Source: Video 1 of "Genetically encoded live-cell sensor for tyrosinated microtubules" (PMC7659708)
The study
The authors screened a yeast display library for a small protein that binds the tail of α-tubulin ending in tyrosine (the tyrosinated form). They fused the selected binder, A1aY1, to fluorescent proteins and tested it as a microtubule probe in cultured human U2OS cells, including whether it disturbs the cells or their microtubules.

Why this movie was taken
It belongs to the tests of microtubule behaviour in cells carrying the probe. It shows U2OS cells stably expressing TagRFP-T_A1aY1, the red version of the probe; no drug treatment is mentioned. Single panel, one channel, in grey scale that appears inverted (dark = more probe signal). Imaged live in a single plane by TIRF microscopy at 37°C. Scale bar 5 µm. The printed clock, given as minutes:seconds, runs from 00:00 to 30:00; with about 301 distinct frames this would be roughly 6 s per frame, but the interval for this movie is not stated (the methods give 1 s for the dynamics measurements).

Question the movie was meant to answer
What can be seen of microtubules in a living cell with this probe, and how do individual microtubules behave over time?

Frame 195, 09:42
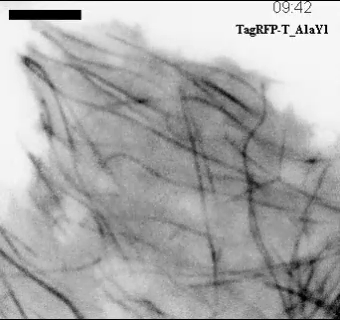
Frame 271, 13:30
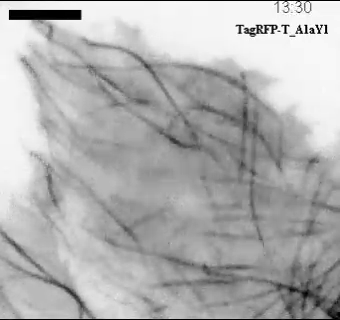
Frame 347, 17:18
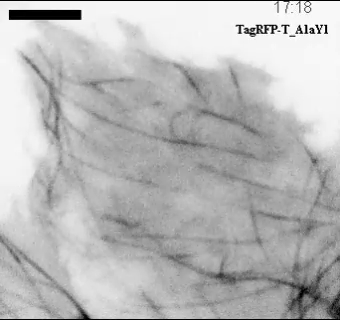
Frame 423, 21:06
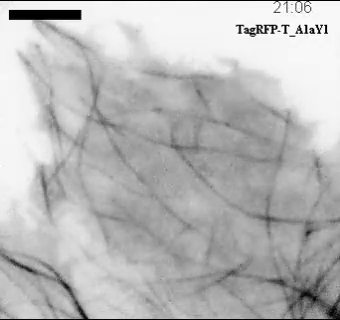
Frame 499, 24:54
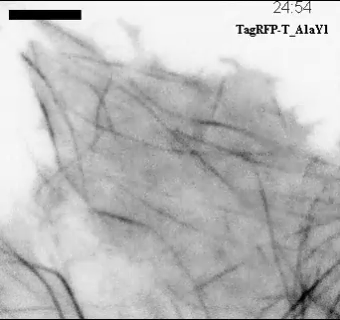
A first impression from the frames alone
A micrometre-scale, sharply curved element keeps its place for many minutes and becomes one side of a two-armed bridge. Seen: a faint curved piece lies at almost the same site at 10:12, 13:30, 15:24 and 16:12, then forms a loop-like shape at 17:18 and two roughly parallel rungs at 18:00-21:24; one rung remains at 22:12. A similar curve lies under the hook at 00:48-01:30. The notes conclude these are separate short pieces, but not why such strongly bent pieces stay here while long neighbours collapse. Inference: both may follow the rim of a rounded organelle or vacuole about 1.5-2 µm across, or be short stabilized microtubules clamped between two filaments. A non-microtubule probe-rich membrane outline is also possible.

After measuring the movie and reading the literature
A tiny bent microtubule bridge lasting many minutes
In one human cell, a faint, sharply bent line about the width of a microtubule could be followed for about 13 minutes as it drifted slowly and became one side of a 1.7-micrometre bridge; it is probably an ordinary long-lived bent microtubule, but no second marker was used to prove this.

Microtubules are thin, stiff filaments that mostly grow and collapse within minutes. The first reader noticed a short, sharply bent piece that seemed to last. I checked every kept frame at this site over the relevant stretches. What it is made of, and what holds it, could not be tested: there is no second marker, z-stack or local perturbation.

The bent line is real, once, in one cell. From about 9:00 to 21:48 it is visible almost frame by frame and as a track in kymographs; the trace has positive contrast in 134 of 134 frames, though the tracker favours dark pixels and small steps. It drifts about 1 µm. From about 16:00 a second limb stands 1.5-1.9 µm to its right and at 24:24-24:36 is the bent end of the upper filament. In the 5 of 10 windows with a good circle fit, the left limb's radius is 0.85-1.32 µm. The early hook lies about 1.5 µm from it and is a different piece.

The best reading is bent microtubules (about 70%). Left-limb width matches reference filaments, although its contrast is lower than all five. Against a simple story, the interior is darker than its sides at 9:00-14:00, so a probe-rich patch is possible early; later the flanks are nearly equal. No lasting void supports an organelle, but none is excluded. At 21:54-22:24 a filament grows across the left limb and it is no longer seen; loss and masking cannot be separated.

It is not exceptional by my tests. About 5% of 520 arbitrary windows gave similarly unbroken paths, and at fixed pixels the limb persists like other faint ridges to 2 min and less at 5-10 min, as expected for a drifting line. The bridge itself was seen in 0 of 3 other movies. By eye, one curled filament lasts 10 min without drug in V3 and one hook about 6 min in nocodazole in V4.

The paper uses Video 1 for growth, pause and catastrophe; Fig. 6A marks other filaments, and keyword searches of text and review history found no mention. The kind is known: stable microtubules in U2OS are described as characteristically curved (PMC9998657), loops are seen in adipocytes (PMC3423385), and radii below 1 µm can be held up to an hour (quoted in PMC9719553). What remains new is one example's geometry and duration, of modest interest.

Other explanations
1) Microtubules following the rim of a rounded organelle ~1.7 µm across: 15%. For: near-circular arc and closed-looking outline at f411-437. Against: no lasting interior void (in/left/right 0.655/0.662/0.612 at f321, 0.617/0.668/0.568 at f401); the right limb outlives the left. Deciding test, an organelle marker, cannot be run.
2) Edge of a probe-rich patch or membrane outline: 10%. For: interior darker than both sides early (0.445 vs 0.561/0.588 at f181; 0.471 vs 0.628/0.621 at f241, though crossing filaments contribute), unequal flanks in the first blocks, and a probe-rich patch nearby at f517-573. Against: flanks nearly equal in most blocks from f275, and width like filaments.
3) Different filaments replacing one another at the site: 5%. Against: near-continuous line; replacement during the 12:00-16:00 crossings is not excluded.
4) Drift, splicing or repeated frames: below 1%. Probe-promoted bending or bundling could contribute; the paper reports occasional bundling at high expression, and this cell's expression level is unknown.

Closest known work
Nearest: PMC9998657 (opened, passages), StableMARK in U2OS by TIRF: states that a characteristic feature of stable microtubules is their curved appearance and shows curvature induction and deformation. Same: cell line, imaging, curved long-lived filaments. Differs: its marker selects stable microtubules; this probe prefers tyrosinated ones.
PMC3423385 (opened, passages): highly curved microtubules and loops in TIRF of adipocytes, curvature persisting in nocodazole. Differs: cell type, abrupt displacements.
PMC4790857 (opened, passages): bends form at pinning points with typical lifetime <1 min in LLC-PK1. Differs: this bend is visible >12 min, but pinning was not measured here.
PMC9719553 (opened, passages): quotes mean cellular curvature 0.39 and breaking curvature 1.5±1.0 per µm, and radii <1 µm held up to an hour without breaking. Ours, about 1 per µm, lies within that range.
Left as new: only this one bridge geometry, with its duration, in one tyrosination-probe cell. Searches for rings around organelles gave no close match among the results listed.

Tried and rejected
Interior-void test: no lasting void; interior darker early, mixed later. Persistence nulls: limb not exceptional, and lower at fixed pixels after 5-10 min. Circle fits: 5 of 10 rejected. Blob co-drift: not shown, 17 against 7 px and a tracker jump. Joining the early hook to the later left limb: rejected, about 1.5 µm apart; whether it is the same as the later right limb could not be settled because long filaments cover the site. Sizes in V3 and V4 not given: the V3 bar measurement failed and the V4 labelled bar implies an unusually small cell.

